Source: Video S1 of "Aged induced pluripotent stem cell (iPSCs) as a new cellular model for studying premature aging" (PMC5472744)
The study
The authors compare human iPSCs reprogrammed from skin fibroblasts and cultured for up to 10 passages ("young") with the same lines kept in culture for more than a year ("aged"), looking at the nuclear envelope, mitochondria and actin cytoskeleton.

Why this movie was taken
To follow actin dynamics live after a drug challenge. The cells, probably young iPSCs, were treated with 100 nM cytochalasin D, which disrupts actin filaments, for 1 h at 37°C and washed three times. SiR-actin, a live probe for F-actin (red), was then added at 1 µM. No other marker is shown. Single panel: an Imaris 3D rendering of confocal z-stacks (63x oil objective, 0.25 µm z-steps), about 2.5 min apart. The printed clock runs from 0 to about 1 h 10 min. Scale bar 20 µm.

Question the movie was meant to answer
What does the actin cytoskeleton do after the drug is removed, how fast, and where in the cells?

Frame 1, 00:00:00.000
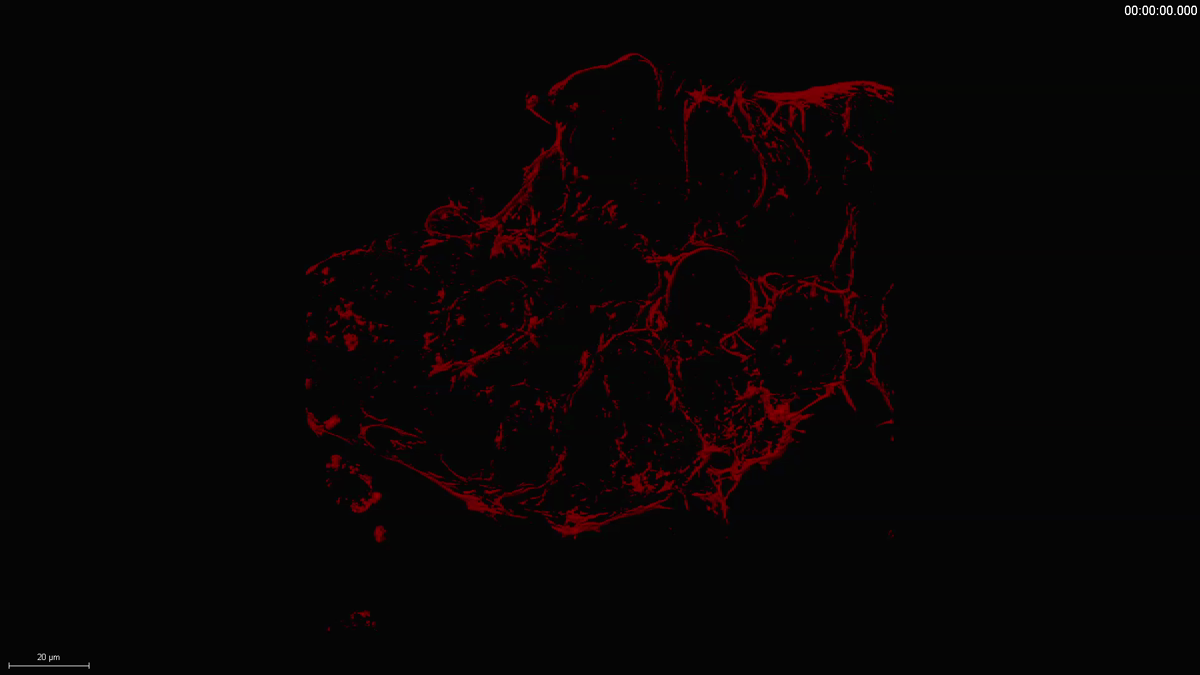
This is part of a colony of human iPSCs, epithelial-like cells that normally hold one another through cadherin junctions backed by cortical actin. In human pluripotent colonies generally, thick contractile bundles also run along the free edge as an actin fence tied to large focal adhesions [PMC6802214]. These structures persist by turnover: monomers add mainly at filament barbed ends, and myosin II keeps the network under tension. Cytochalasin D caps barbed ends, so networks shorten, tear and collapse into clumps. Its binding is reversible, so the experiment asks where and how quickly the washed cells rebuild.

At the start of the recording, the cells appear to hold a damaged but not erased network. SiR-actin marks many short rods and puncta within the cells, and several cell borders are broken lines. Severed or aggregated filaments would look like this, but so would fairly intact borders that the probe has only begun to stain. Bundles still follow much of the colony margin, with short spikes that could be filopodia or retraction fibres. One interior cell keeps a smooth, nearly complete round cortex; it may be rounded for mitosis, but no DNA marker can confirm this. Some structure may have survived the drug or already regrown since washout. SiR-actin is still entering the cells and, being jasplakinolide-based, can stabilise filaments [PMC12684325], so later brightening alone will not prove new assembly.

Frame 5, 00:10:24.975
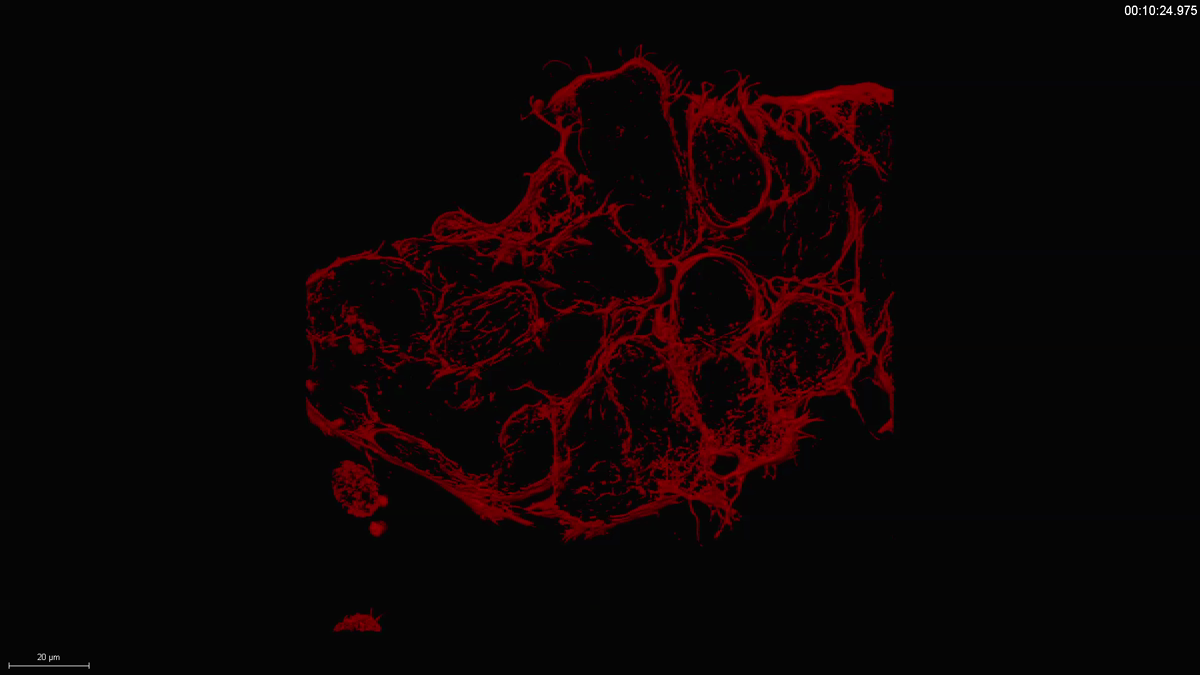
The colony's junctional actin now reads as a connected network. Borders that were broken lines fill in and thicken over the first 10 min, and the egg-shaped cell near the upper margin has closed its outline by about 5 min. The cells barely move, so F-actin is appearing along existing contacts, where cadherin complexes probably anchor filaments and, with barbed ends free of drug, could nucleate new ones. In chick fibroblasts washed out of cytochalasin B, cortical actin is likewise among the first structures to return [PMC4847871].

Cell interiors differ. An oblong cell in the left half of the colony lays down parallel strands from about 5 min, several of them 7 to 9 µm long by 10 min; they may be early stress fibres or ordered cortical bundles. Other cell bodies, and an isolated round cell, carry only short rods, perhaps microvilli or short cortical filaments.

Fine spikes now stand on the upper free edge. Some first show at about 5 min as detached outer segments, already in their final place before their bases are visible. Staining of existing filopodia or retraction fibres explains these better than regrowth from the edge.

SiR-actin loading is a strong alternative elsewhere too, since signal rises everywhere, largely on lines already faintly present; both probably contribute.

The smooth ring noted earlier is weaker evidence for mitosis: neighbours now show similar outlines, and its lower side remains irregular.

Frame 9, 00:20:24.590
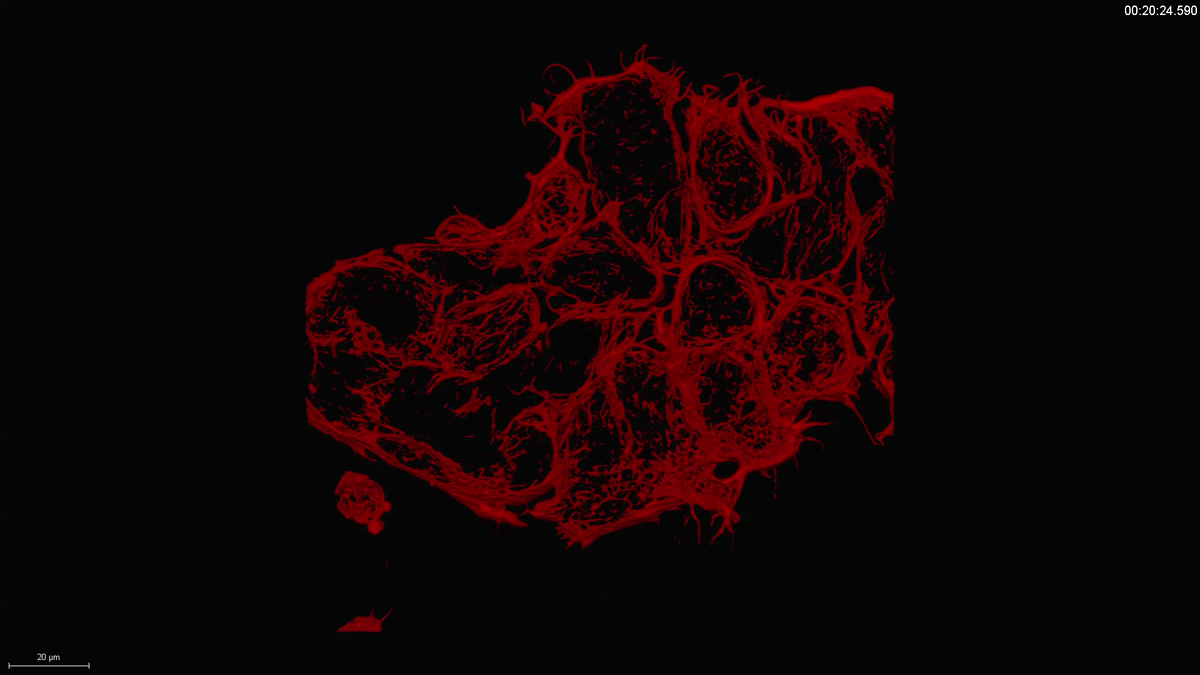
The colony's F-actin recovery now extends beyond the junctions. The rounder cells, including the smooth-ringed one that was nearly empty inside, gain scattered puncta and short rods, probably microvilli or small cortical filaments. A cell near the upper right instead develops roughly parallel streaks, clear by about 15 min, and so joins the oblong left cell, whose strands thicken and link up. Both may be building early basal stress fibres ordered by myosin tension, although the depth of the strands cannot be read here.

Existing borders thicken into several strands while cells keep their places relative to one another, so the junctional scaffold seems to be reinforced rather than rearranged.

Along the lower-right free edge some spikes look longer and more curved, and a partly visible cell below the colony shows thin processes with a separate line of actin farther out. Outer pieces again become visible before they join their bases, which points to the probe reaching thin, existing filopodia or tethers. Some real growth is possible, but these spikes do not separate polymerisation from loading.

Interior filling is uneven, with a few cell bodies still nearly empty. Cells may differ in recovery, but continued SiR-actin loading and a rendering threshold could also reveal faint filaments at different times.

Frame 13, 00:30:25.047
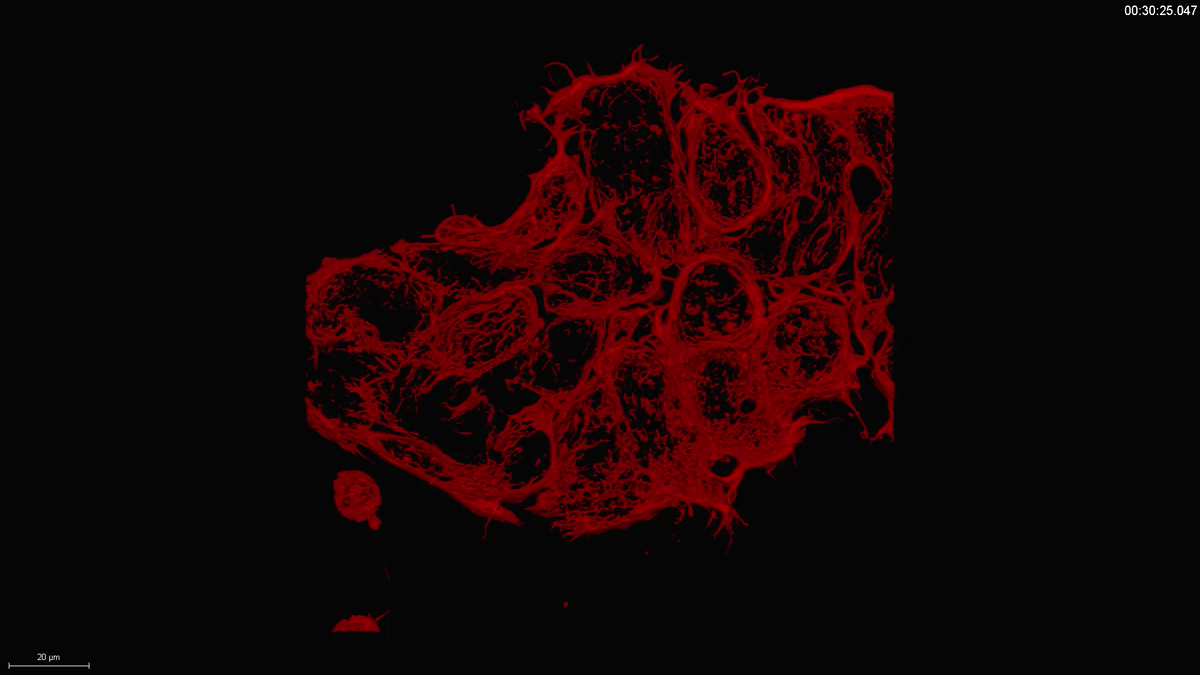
The colony keeps recovering through local assembly: F-actin thickens existing cortices and fills in between them while cell positions barely change. The smooth-ringed cell's border has become a broad, multistranded band, and its formerly irregular lower side is now more continuous. Its interior rods and puncta coarsen, perhaps by crosslinking or clustering. The nearly empty cell to its left gains actin mainly from its edges inward, suggesting delayed cortical recovery rather than permanent loss, although probe loading could produce the same sequence.

The lower-right free edge becomes smoother as several spikes shorten or disappear, while others persist. Protrusions there are therefore turning over, possibly folding into the marginal network; this remodelling is hard to explain by SiR-actin loading alone.

In the cell below the ringed one, a round F-actin-free spot with a distinct rim, recognisable since about 15 min, stands out more sharply as the actin around it fills in. It could be a vacuole, a macropinosome or a gap in the cortical mesh; without a membrane marker these cannot be separated.

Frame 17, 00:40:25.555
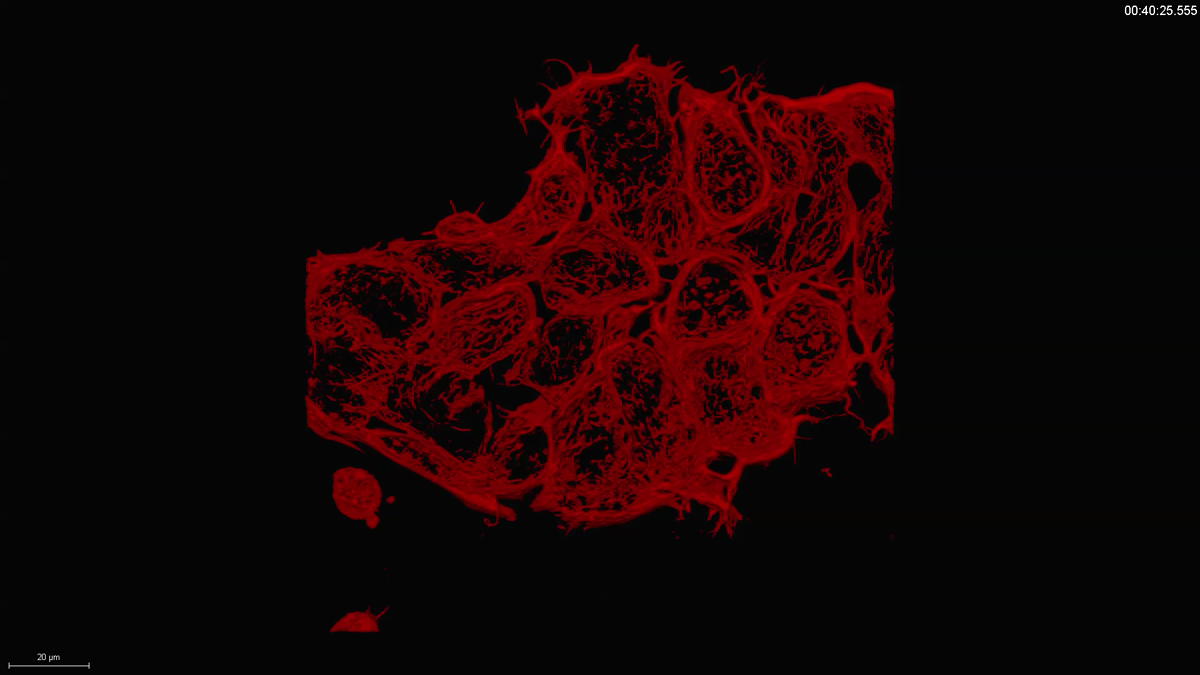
The colony's cells are now consolidating their cortices. The ringed cell, the oval cell to its upper left and the cell to its right have broader, more continuous F-actin bands, as if separate strands were being bundled, probably by crosslinkers and myosin II. The nearly empty cell left of the ringed one catches up: rods spread inward from its border and its outline closes, mainly between 30 and 38 min, after which filling pauses with more than half of its interior still dark. That supports delayed recovery, and a stepwise rise in one cell is less like steady probe loading, though loading is not excluded.

The round F-actin-free spot noted earlier proves transient. It shrinks to a small rimmed ring by about 35 min and is gone by 38 min; a separate gap opens nearby at 40 min. A mesh hole being filled or a shrinking vesicle would both fit.

Inside the ringed cell, actin stays in coarse, shifting clumps rather than joining into long fibres, whereas its right-hand neighbour already fills its gaps with mesh. On the left part of the upper free edge, short spikes show at about 35 to 38 min and are mostly gone by 40 min, so protrusions there also turn over.

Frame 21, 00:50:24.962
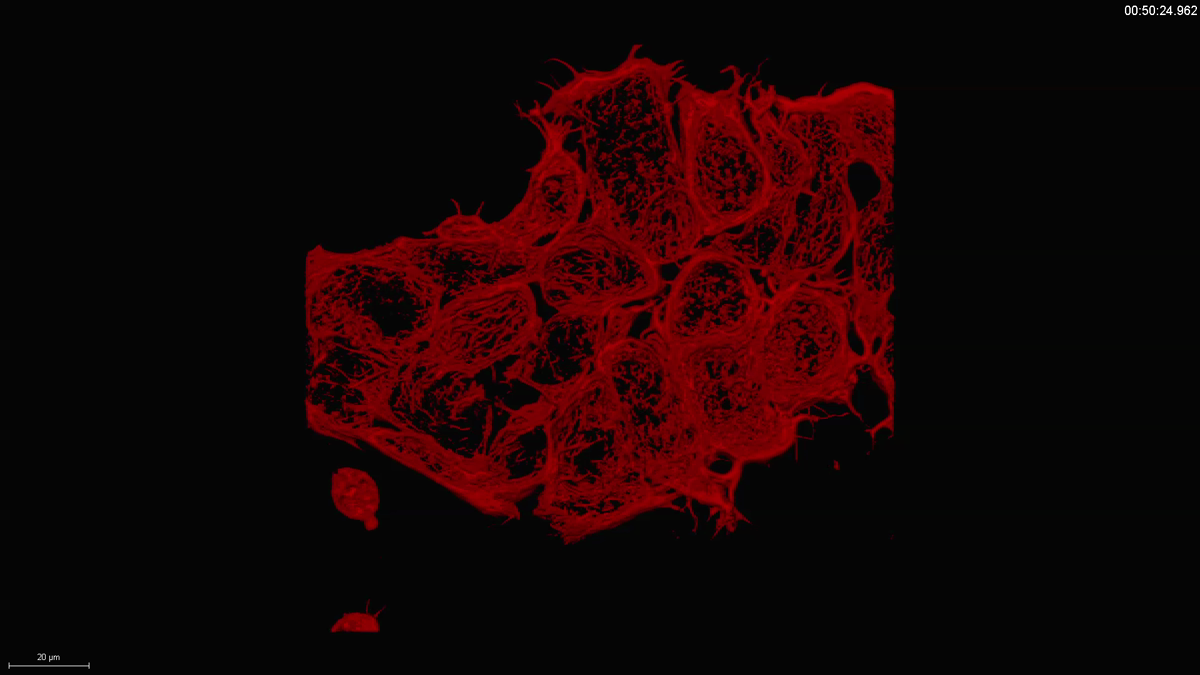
The ringed cell now knits its internal F-actin into a mesh. Its coarse clumps give way to finer, interconnected strands, progressively from about 43 min, and the dark gaps between them shrink. Clumping was therefore a passing stage here. Renewed barbed-end growth and crosslinking probably disperse or link the aggregates, although probe loading could also reveal faint connecting strands. Its right-hand neighbour was already meshed and mainly loses its remaining gaps, without its strands becoming finer. Long stress fibres still do not dominate the colony.

At the lower free margin, a cell spreads outward after drawing back slightly during the previous ten minutes. Its rounded edge extends into a broad, angular sheet from about 45 min and is nearly straight by 50 min, gaining about 50 µm² with a corner pushed out by 2 to 3 µm. This probably combines Arp2/3-driven lamellar growth with tension along the edge, and new outward shape is harder to attribute to SiR-actin than brightening is.

The sparse cell near the lower-left margin goes on filling gradually, as it has since about 20 min, without a sudden change, and wide gaps remain. Elsewhere, cell positions and contacts hold, and edge spikes keep remodelling.

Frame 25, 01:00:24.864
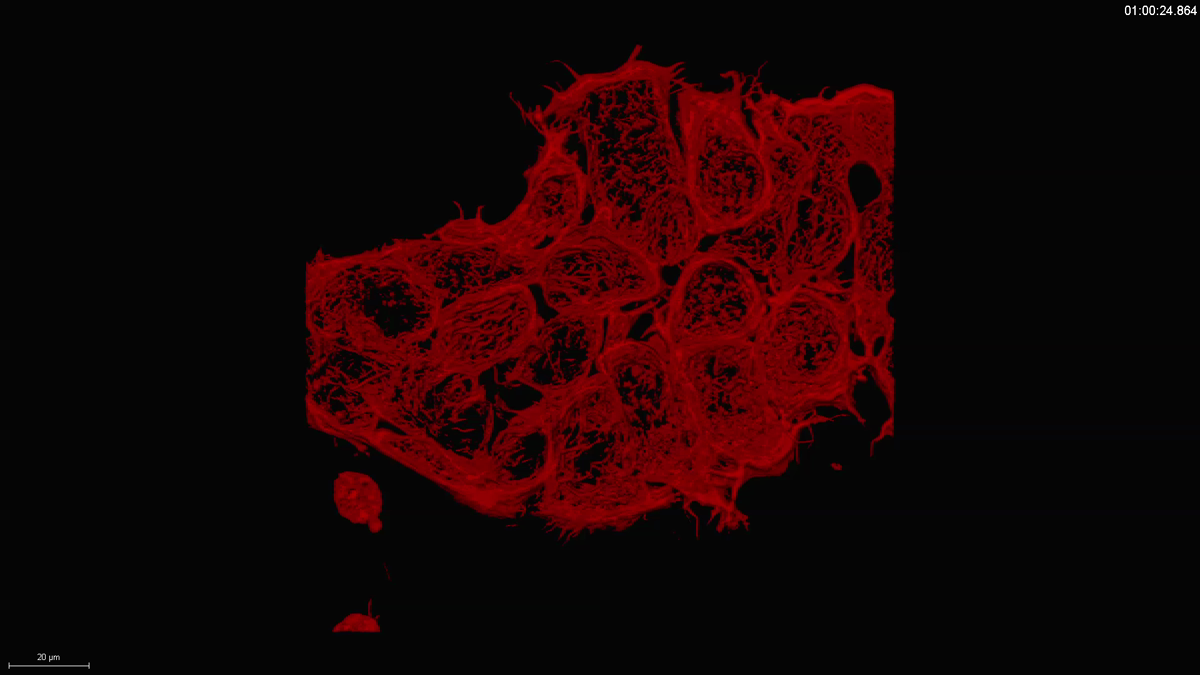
The colony's clearest change is now at its free edge, where cells reshape their protrusions. The cell that spread along the lower margin loses its straight, pointed edge: by about 53 min it is rounded, it becomes fringed with short spikes, and the notch separating it from its left neighbour closes by 60 min. Farther right, a thin sheet advances about 3.5 µm between 53 and 55 min, widens slightly by 58 min and then holds, while the small gap enclosed by that edge fills in. This looks like Arp2/3-driven lamellipodia with filopodia, needing uncapped barbed ends; probe loading alone would not be expected to move the boundary so abruptly after nearly an hour. Edge tension apparently no longer keeps the margin straight.

Inside the colony, recovery is out of step. The ringed cell and its right-hand neighbour retain their cortical bands and internal meshes with almost no net gain, a near-plateau in visible F-actin. Slower cells are still filling: the large cell under the upper free edge goes from about half to two thirds covered by mesh, and cells near the upper right become nearly continuous. The sparse lower-left cell and the formerly empty one left of the ringed cell also gain, but keep large gaps, so their recovery is only partial.

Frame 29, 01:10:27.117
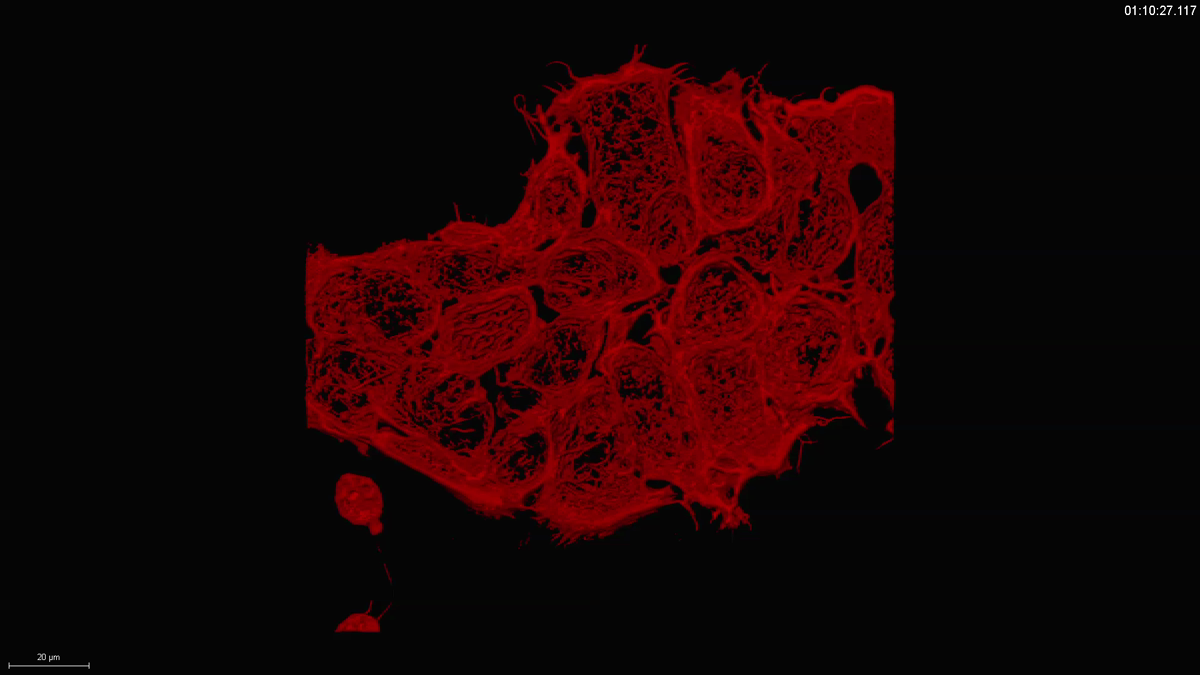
The colony is now close to a dynamic steady state: established cortices persist while fine protrusions keep turning over. The ringed cell and its neighbours keep their thick borders, contacts and positions. Internal meshes thin across the whole colony at about 68 min and refill at 70 min. Because many cells change together, and a curved edge spike shortens and returns at the same times, this flicker is probably focus or rendering rather than actin loss and regrowth.

The free edge gives clearer evidence of movement. A long spike at the upper-left corner swings outward by 68 min and curls into a loop by 70 min, a change of shape that brightness alone cannot produce. Polymerisation, retrograde flow, buckling or passive bending could all contribute. Two short spikes beside it persist, one dropping from view only at 68 min. The cell on the lower margin pushes its edge out again, with a modest net gain in area.

The ringed cell has neither divided nor changed shape much in 70 min, further weakening the mitosis idea. Overall, visible F-actin returned first at junctions and cortices, with parallel strands early in one cell, then as internal meshes, while the clearest new edge sheets came late; long stress fibres never became dominant. Without untreated cells, complete recovery cannot be claimed.

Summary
Human iPSCs hold their colony together with cortical actin, probably anchored at cadherin junctions, and keep it by continual filament turnover. Cytochalasin D caps barbed ends, and at 0 min the washed cells show broken borders, short rods and puncta, with marginal bundles partly preserved. By 10 min F-actin links the borders into one network along existing contacts, and an oblong cell on the left already carries parallel strands. By 20 min, rods fill many cell bodies and streaks appear in an upper-right cell. From 30 to 40 min, cortices become broad bands, and a slower cell closes its outline and starts to fill. From about 43 to 50 min, coarse clumps in the ringed cell give way to a finer mesh. At 45–60 min, cells at the lower margin extend and reshape sheets, while slower interiors still fill. By 70 min, cell positions and borders are stable while protrusions still turn over. Barbed-end growth, crosslinking and myosin tension probably drive this, but none was measured, and SiR-actin loading adds to the brightening.

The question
The movie answers partly. The location is clearest: F-actin connects first at cell borders (0 to 10 min), then rods and meshes occupy cell bodies (mostly 10 to 50 min, later in slow cells). Clear sheet extension comes last, at 45–60 min. Edge spikes seen in the first 20 min are weak evidence, because some appear outer end first, as if existing spikes were being stained. Long stress fibres never dominate. The speed is less certain. Half of the total rise in labelled area is reached by about 18–20 min, and the rise then slows without fully stopping, but the probe was loading over the same period and may stabilise filaments. Cortical return within minutes does fit other work: in chick fibroblasts after cytochalasin B washout, most cells had a cortex by 5 min [PMC4847871]. Moving edges and clump-to-mesh reorganisation are the best evidence here for live actin. The paper's companion movie, probably the aged cells, stays nearly flat for about 25 min and ends with about a sixth of the labelled area seen here. That fits slower recovery, but different cell density, focal depth, probe uptake or rendering could also produce it. Without pre-drug or untreated cells, complete recovery cannot be shown, and one movie per group cannot establish an age effect.

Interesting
1. Dark gaps between cells. A rimmed gap of about 65 µm² near the upper right is outlined by about 15 min and hardly changes to 70 min, while one left of the ringed cell roughly doubles from 20 to 70 min even as actin signal rises around it. The stable gap may be a small lumen or an uncovered space; the growing one may reflect cortical tension pulling a contact apart. The gaps are fairly certain, their nature is not. Test with E-cadherin, ZO-1, podocalyxin and a membrane dye, with and without blebbistatin.

2. Clumps before mesh. The ringed cell carries coarse clumps at 40 min and a finer mesh by 50 min; its right-hand neighbour shows no such clear step. Drug-induced aggregates may be dispersed and reused. Confidence is moderate, because rendering could hide connecting strands. Test with photoconvertible actin, LifeAct imaging and cofilin or Arp2/3 inhibition.

3. Unequal recovery between neighbours. The sparse cell left of the ringed one fills mainly at 30–38 min, pauses, and rises again after about 55 min, and the lower-left cell still has large gaps at 60 min, when the ringed cell has been near its plateau for about 10 min. Cells may differ in drug retention, cell-cycle stage or actin regulation. The difference is clear, the cause unknown. Test by preloading the probe, adding a FUCCI reporter and blocking efflux.

